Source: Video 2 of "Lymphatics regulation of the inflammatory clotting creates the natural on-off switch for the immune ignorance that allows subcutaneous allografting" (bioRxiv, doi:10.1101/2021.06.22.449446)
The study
The authors work mainly in mouse ear skin. They provoke clotting inside collecting lymphatic vessels, or destroy the vessel lining with a light-activated drug, and follow vessels and cells by live fluorescence imaging.

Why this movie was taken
It is a reference recording, used to help interpret how a fluorescent protein filling the cytoplasm behaves in other live movies of the study. It shows no lymphatic vessel treatment. The cells are B16-F10 mouse melanoma cells carrying GFP, grown for one week in the mouse ear. Single panel, one GFP signal: the white-to-green colour gradient was chosen for clarity, so white/grey and green are not two markers. About 200 frames over about 2 h, roughly 36 s apart (calculated from the printed clock, 2:30:57 PM to 4:30:19 PM); playback 15 fps. Scale bar 75 µm. No drug or light treatment of these cells is stated.

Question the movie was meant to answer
What happens to individual GFP-labelled cells over two hours, in shape, number and position, and in the brightness and distribution of their fluorescence?

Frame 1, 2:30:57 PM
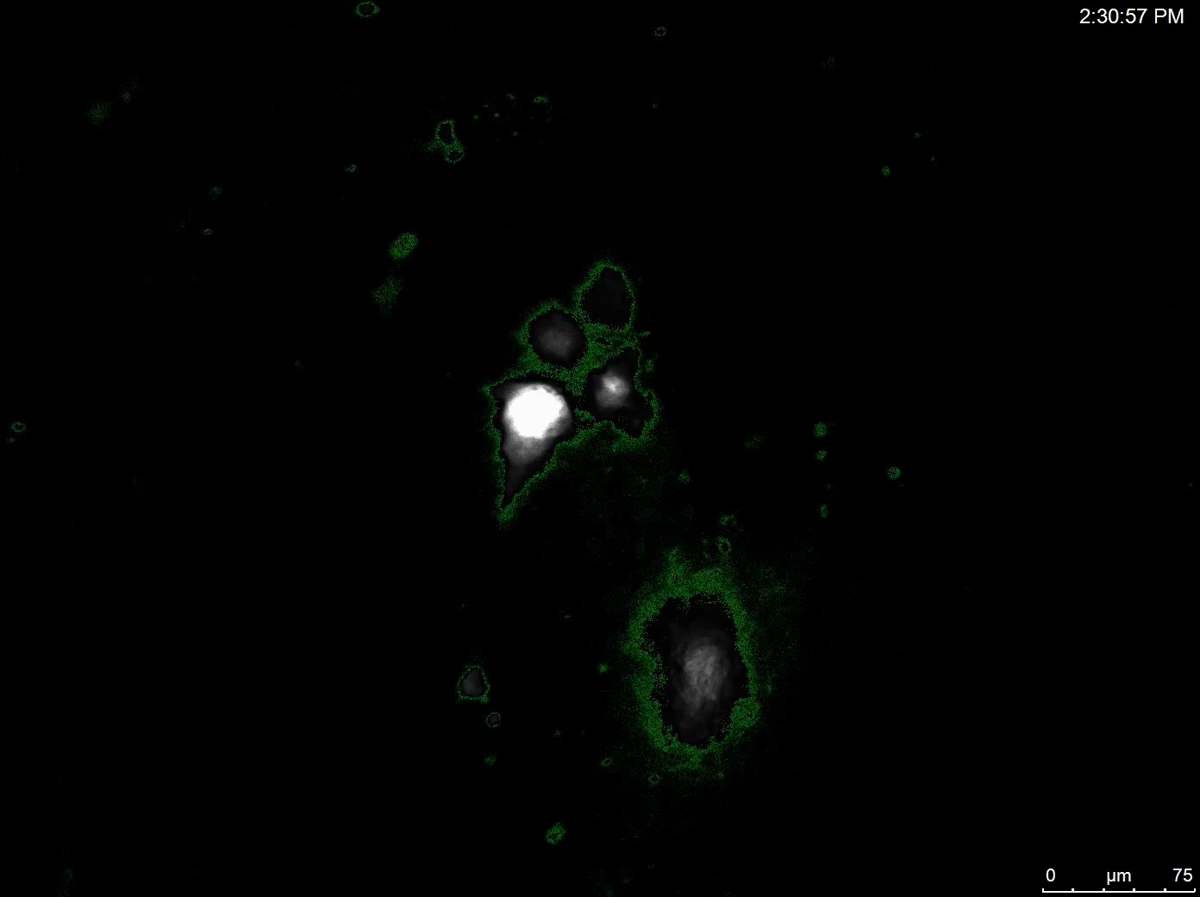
B16-F10 melanoma cells, one week after being placed in mouse ear skin, are living among dermal collagen, vessels and host cells that carry no label and stay dark. Their GFP is a small soluble protein, known to diffuse through the cytoplasm and usually into the nucleus, so it acts as a volume filler. An intact membrane keeps it inside; rupture would let it drain within minutes or less, whereas shape change or blebbing would only redistribute it. The movie asks how such a signal behaves over two hours without any stated treatment.

At the start, four neighbouring cells form a loose cluster, and a larger body lies apart from them, either one spread cell or several overlapping. GFP content differs widely: one cell saturates the display in its rounded body and tapers into a dimmer, thinner process, suggesting a polarised, attached cell with most of its volume in the body. Its neighbours are much fainter, which could reflect lower expression, less thickness in focus, or earlier GFP loss. The speckled rims are the lowest signal on this colour scale, and the dark band inside them is probably intermediate signal, not a GFP-free zone. The scattered small particles could be cell fragments, vesicles or autofluorescence. One frame cannot show who is healthy or dying.

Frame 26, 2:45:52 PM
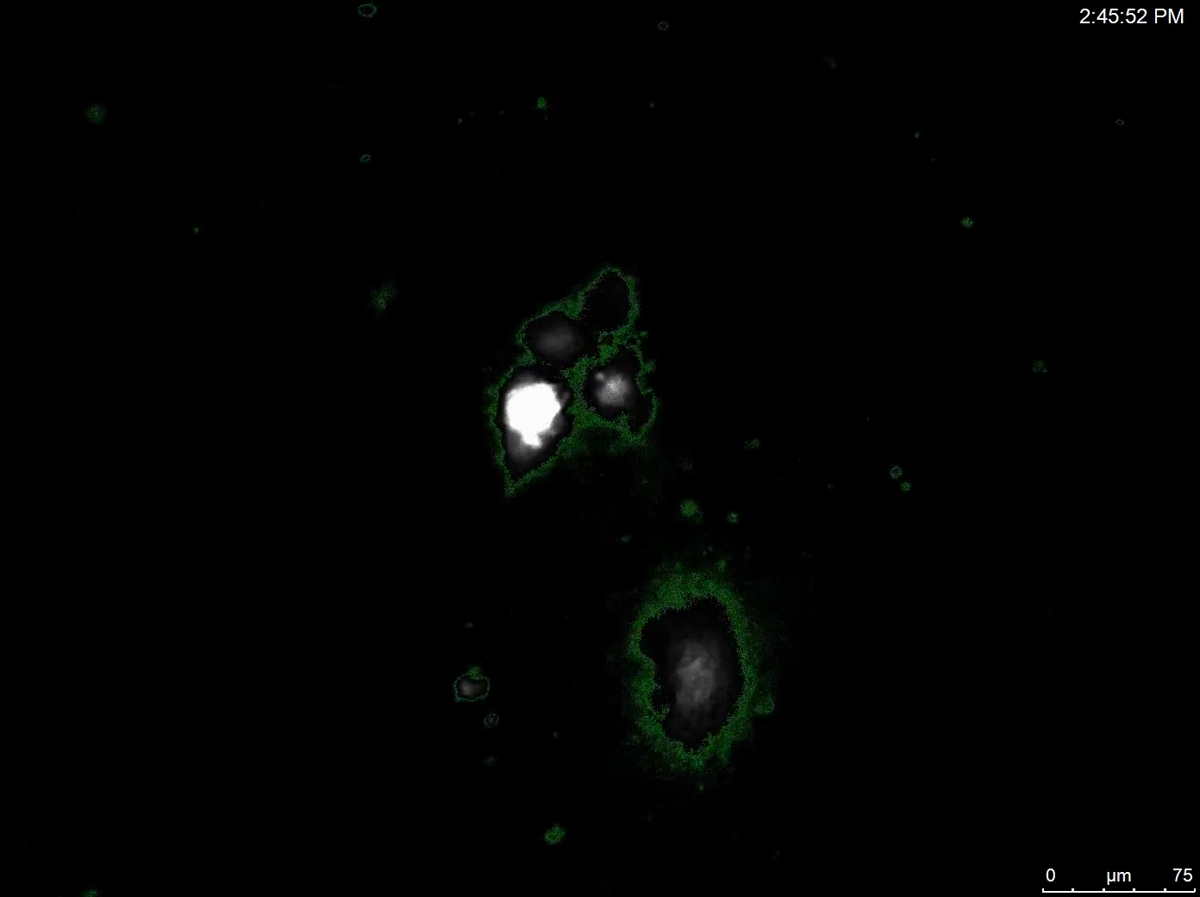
The brightest melanoma cell is pulling in its tapered process while its body stays in place. The process keeps its length for the first several minutes, then its tip draws in by roughly 10 µm, probably through actomyosin contraction and loosening of adhesion. As it shortens, the saturated GFP region loses its smooth outline and pushes a lobe toward the process, and a small dimmer bulge forms on the side facing the neighbour. This fits cytoplasm being redistributed into a more compact, uneven shape; the bulge could be a bleb or a short protrusion. GFP shows no obvious drainage, so gross rupture is unlikely, though saturation would hide a modest loss.

The adjacent cell now shows a small bright spot beside its body, perhaps a bleb or a fragment. The upper-left neighbour has flattened slightly, while the large separate body is nearly unchanged. Several small particles shift or vanish, so they are probably mobile or moving out of focus.

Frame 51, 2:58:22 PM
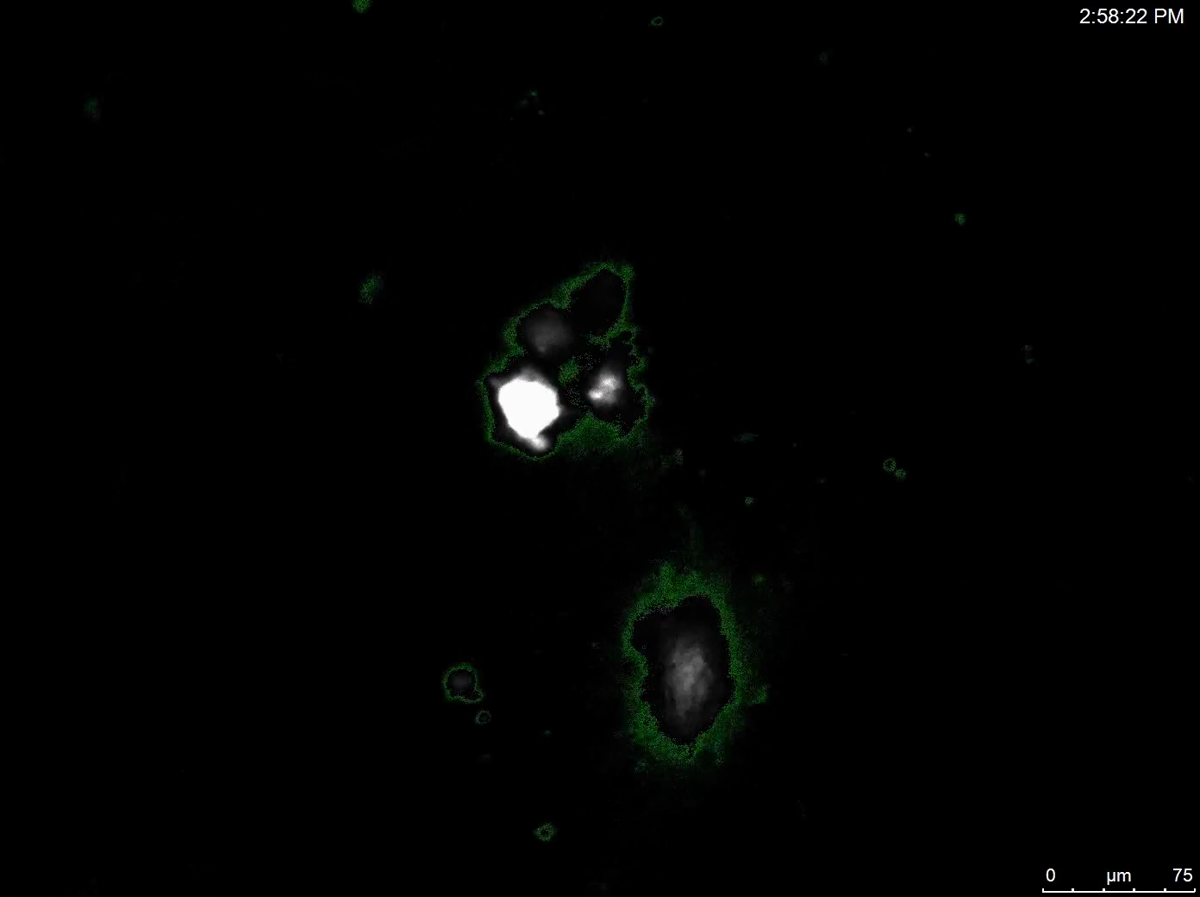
The brightest melanoma cell finishes drawing in its tapered process and becomes compact, but its surface stays active. Most of the shortening is over by about 2:52, and the tip has moved in by roughly 15 µm, leaving an angular body. Short lobes then form where the process was: one is there at 2:52, gone two minutes later, and another is out by 2:56 and persists. The earlier bulge facing the neighbour has also disappeared, and a faint strand links the body to the upper neighbour from about 2:52 to 2:55. This turnover favours blebs, probably driven by cortical contraction, although brief protrusions remain possible. The body stays saturated with no visible GFP loss, so its membrane is probably intact.

In the adjacent cell, a bright focus appears at about 2:53 and soon becomes two or three. Cytoplasm is probably gathering into blebs or thicker lobes, perhaps early fragmentation; GFP in vesicles or a focus change could look similar.

The small isolated body loses its brighter centre by about 2:52, through leakage or loss of focus. The other cells change little; the slight late shift is shared by the whole field, so it is not migration.

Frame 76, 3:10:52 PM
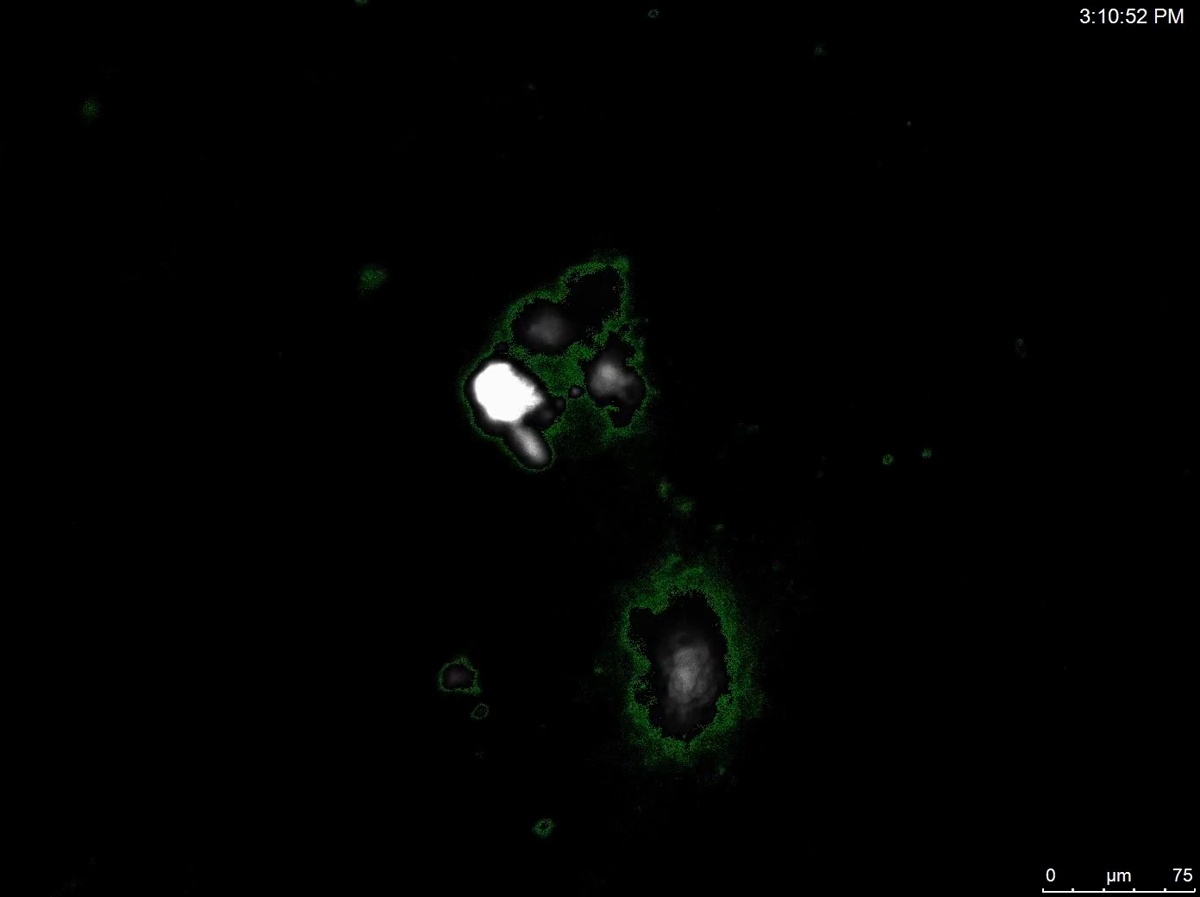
The brightest melanoma cell switches from rounding up to re-extending. Its lower lobe, once about 10 µm long, grows steadily into a smooth, blunt process of roughly 25 µm, while the body shifts some 10 µm the opposite way relative to the rest of the field. The body elongates first, then rounds again by the end. Steady growth over about 12 minutes corrects my bleb reading for this lobe: blebs usually retract within a minute or two. It is more likely a cytoplasm-filled protrusion or an anchored tail stretching as the body moves off; which end leads is unclear. The process is dimmer than the body, as expected of a volume filler in a thinner part.

A second projection forms on the side facing the adjacent cell from about 3:04, with faint small bodies beyond it, possibly fragments or fine protrusions. Faint signal between the cells also increases; thin processes, slight leakage or scattered light could cause it. The main body stays saturated, arguing against rupture.

The adjacent cell's foci merge into one smoother signal by about 3:07, weakening the fragmentation idea.

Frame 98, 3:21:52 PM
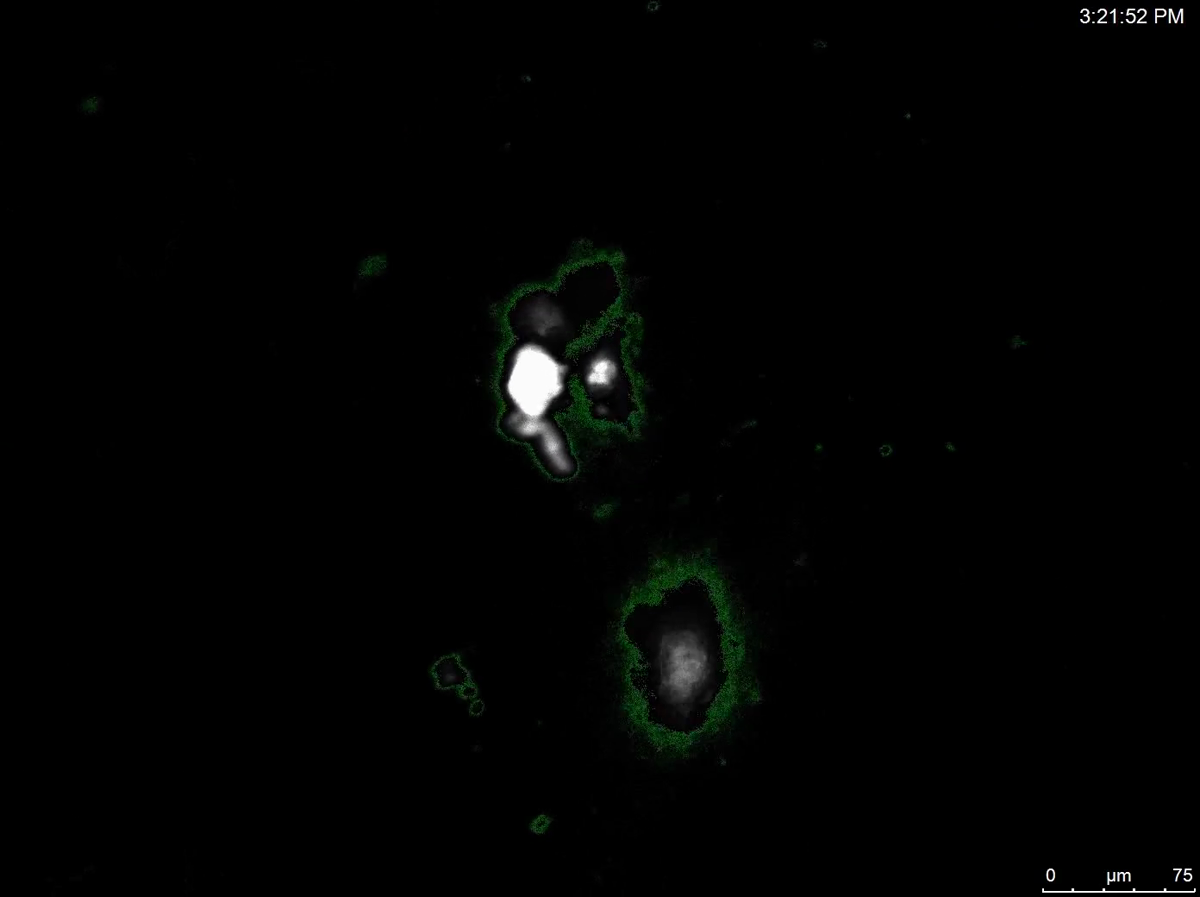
The brightest melanoma cell is moving toward its neighbour. Its body advances slowly until about 3:18, then covers most of a roughly 15 µm shift in the last few minutes, while the large separate body does not share this sideways movement. The tip of the process travels too, and the process lengthens slightly, which weakens my anchored-tail idea. A side lobe appears at its base by 3:16 and persists, so cytoplasm is probably filling a second protrusion.

The projection facing the neighbour is gone by 3:14, re-forms by 3:16 and has mostly receded by the end, perhaps as brief exploratory protrusions or blebs. The body stays saturated, with no visible GFP drainage.

The adjacent cell becomes a compact, much brighter, lobed focus, probably because its cytoplasm contracts or moves into the focal plane. Fragmentation is therefore possible again. The upper neighbour's signal wavers slightly without a lasting fall, so it is probably intact and only shifting in shape or depth.

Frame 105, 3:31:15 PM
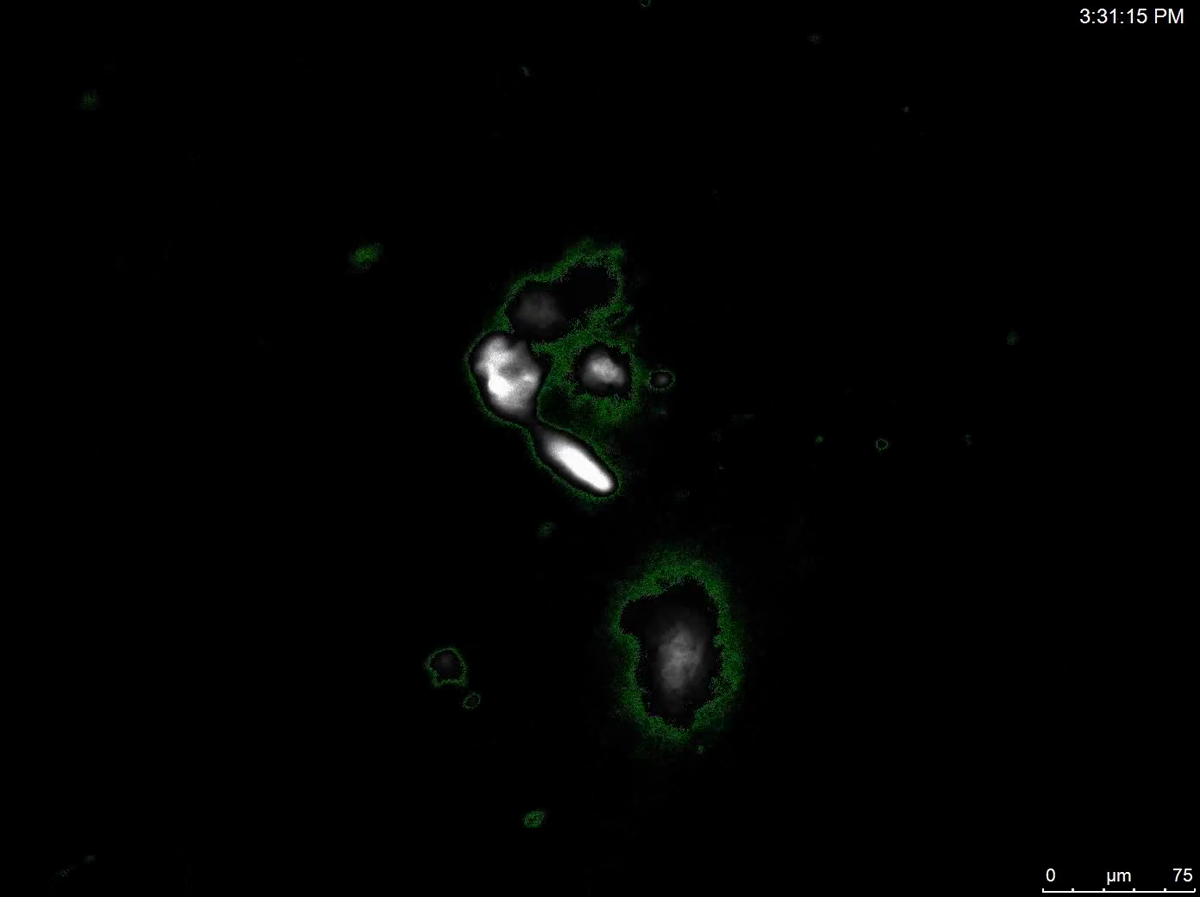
The brightest melanoma cell has become two joined masses, either by dividing or by moving much of its cytoplasm out of its body and into its process. Until about 3:25 the body stays saturated but shrinks and turns knobbly, while the side lobe merges into a lengthening process. The recording then breaks for more than six minutes, so the decisive change goes unseen. By 3:31 the distal part is a saturated spindle, joined by a thin, dim neck to a mottled, dimmer body. The tip has advanced roughly 25 µm, while the body has shifted about 10 µm the other way, so its approach to the neighbour was temporary.

The two masses are of comparable size, with outlines of roughly 350 and 500 µm², and share one narrow bridge, which fits late cytokinesis, although no furrow or chromosomes are visible. Contraction-driven flow through a constriction, perhaps a tight collagen gap, or two overlapping cells separating could look similar. Saturation prevents a GFP balance, so some leakage or flattening cannot be excluded, but the steady large body argues against general dimming. The darker patch could be the nucleus or a vacuole.

The adjacent cell's focus dims and broadens, and a small separate body appears beside it, possibly a shed fragment.

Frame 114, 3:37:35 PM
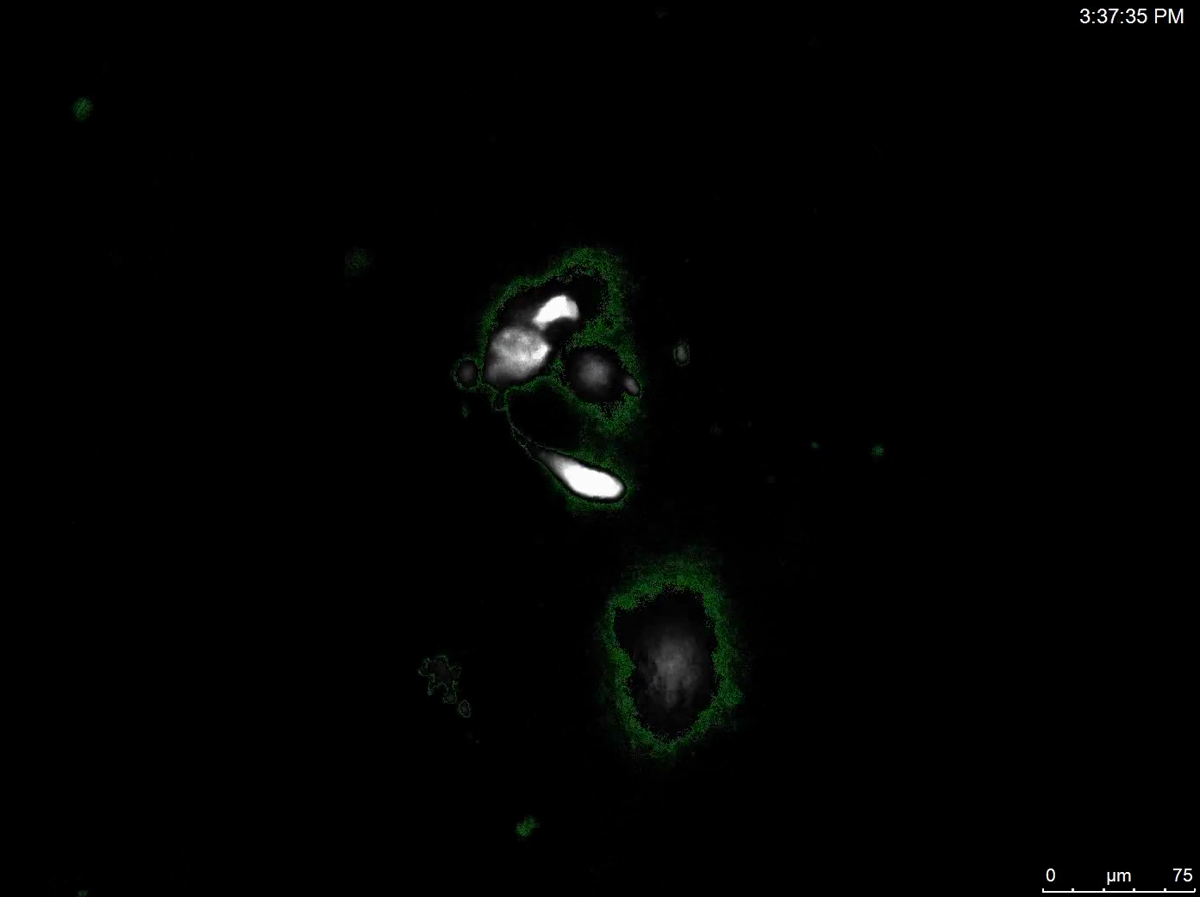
The brightest melanoma cell is separating into two parts. The neck linking its spindle to the body narrows to a thread by about 3:33, then lengthens and is barely traceable by 3:37, as the parts move apart. The spindle stays saturated while the body stays dim. Soluble GFP should even out quickly through an open neck, so the thread is probably nearly closed. A long, thinning bridge between two bodies of similar size is what the end of cell division looks like, so cytokinesis now seems more likely than flow within one cell. Shedding of a large fragment, or two cells that overlapped all along, also remain possible.

The body rounds up and puts out a bulge on its outer side from about 3:32, which becomes a dim, nearly detached sphere, probably a bleb or vesicle. The adjacent cell briefly forms a spike, then rounds and dims with a small body at its edge.

A saturated body appears beside the upper neighbour between 3:33 and 3:36. The recording skips over two minutes there, and the field shifts and distant particles change at the same time, so a depth shift may have revealed it, rather than a sudden GFP rise.

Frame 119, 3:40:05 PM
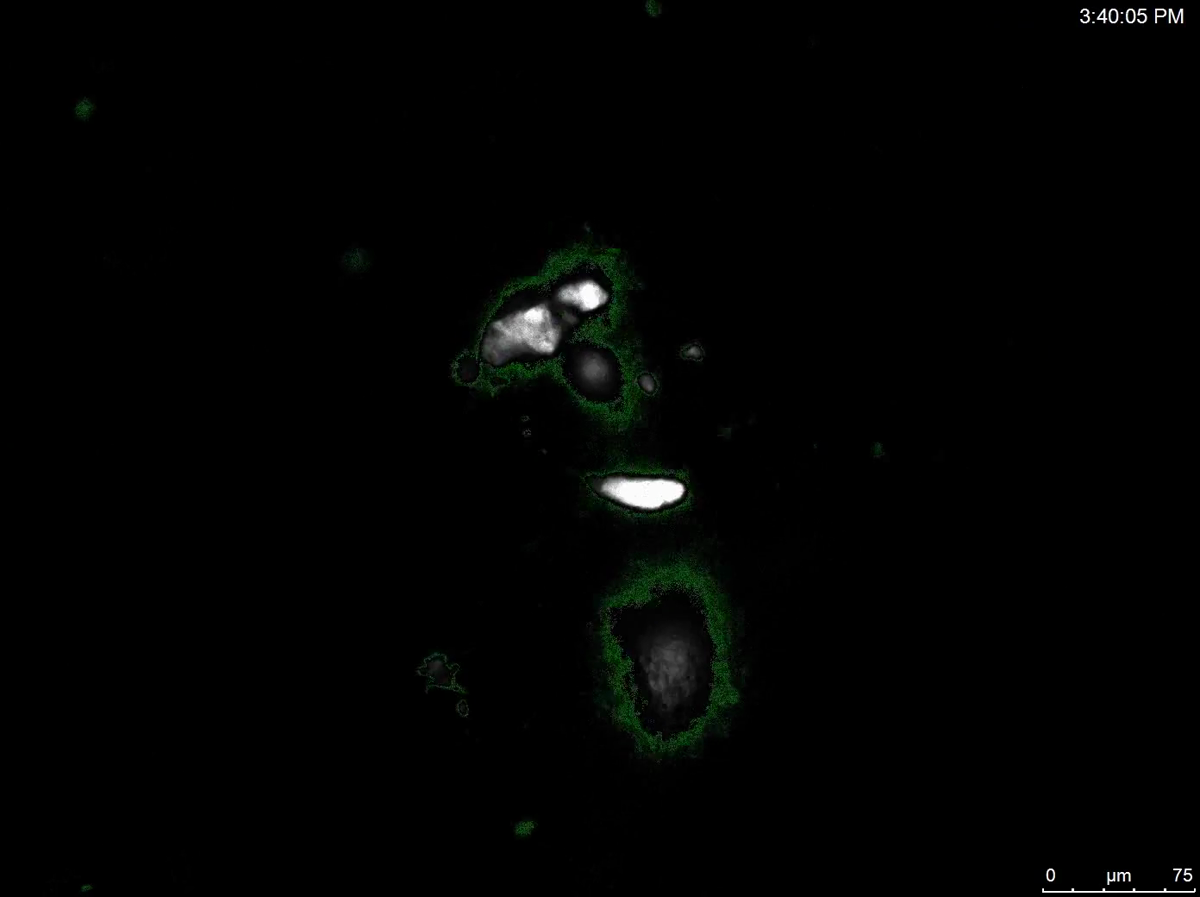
The melanoma cell's two parts come fully apart as the thread between them breaks, leaving two separate bodies. The thread thins and beads while the spindle creeps away by several micrometres. Between 3:39:35 and 3:40:05 it disappears, and the spindle jumps roughly 20 µm and swings round. The large separate body stays put, so this is not tissue drift. The sudden release at the spindle suggests the thread was a real, stretched membrane tether, which weakens chance overlap. The dim body shifts almost 10 µm in the same interval, but obliquely, and it was already moving that way, so recoil at its end is uncertain. Tiny specks on the thread's former path are probably remnants. The spindle stays saturated, so its membrane probably resealed without large leakage. Abscission of two daughter cells fits well; shedding of a large fragment remains possible.

The dim body becomes angular and extends toward the bright upper body, with faint signal briefly between them. Its outer sphere dims further, through GFP loss or defocus, and the small body beside the adjacent cell moves away, supporting detachment.

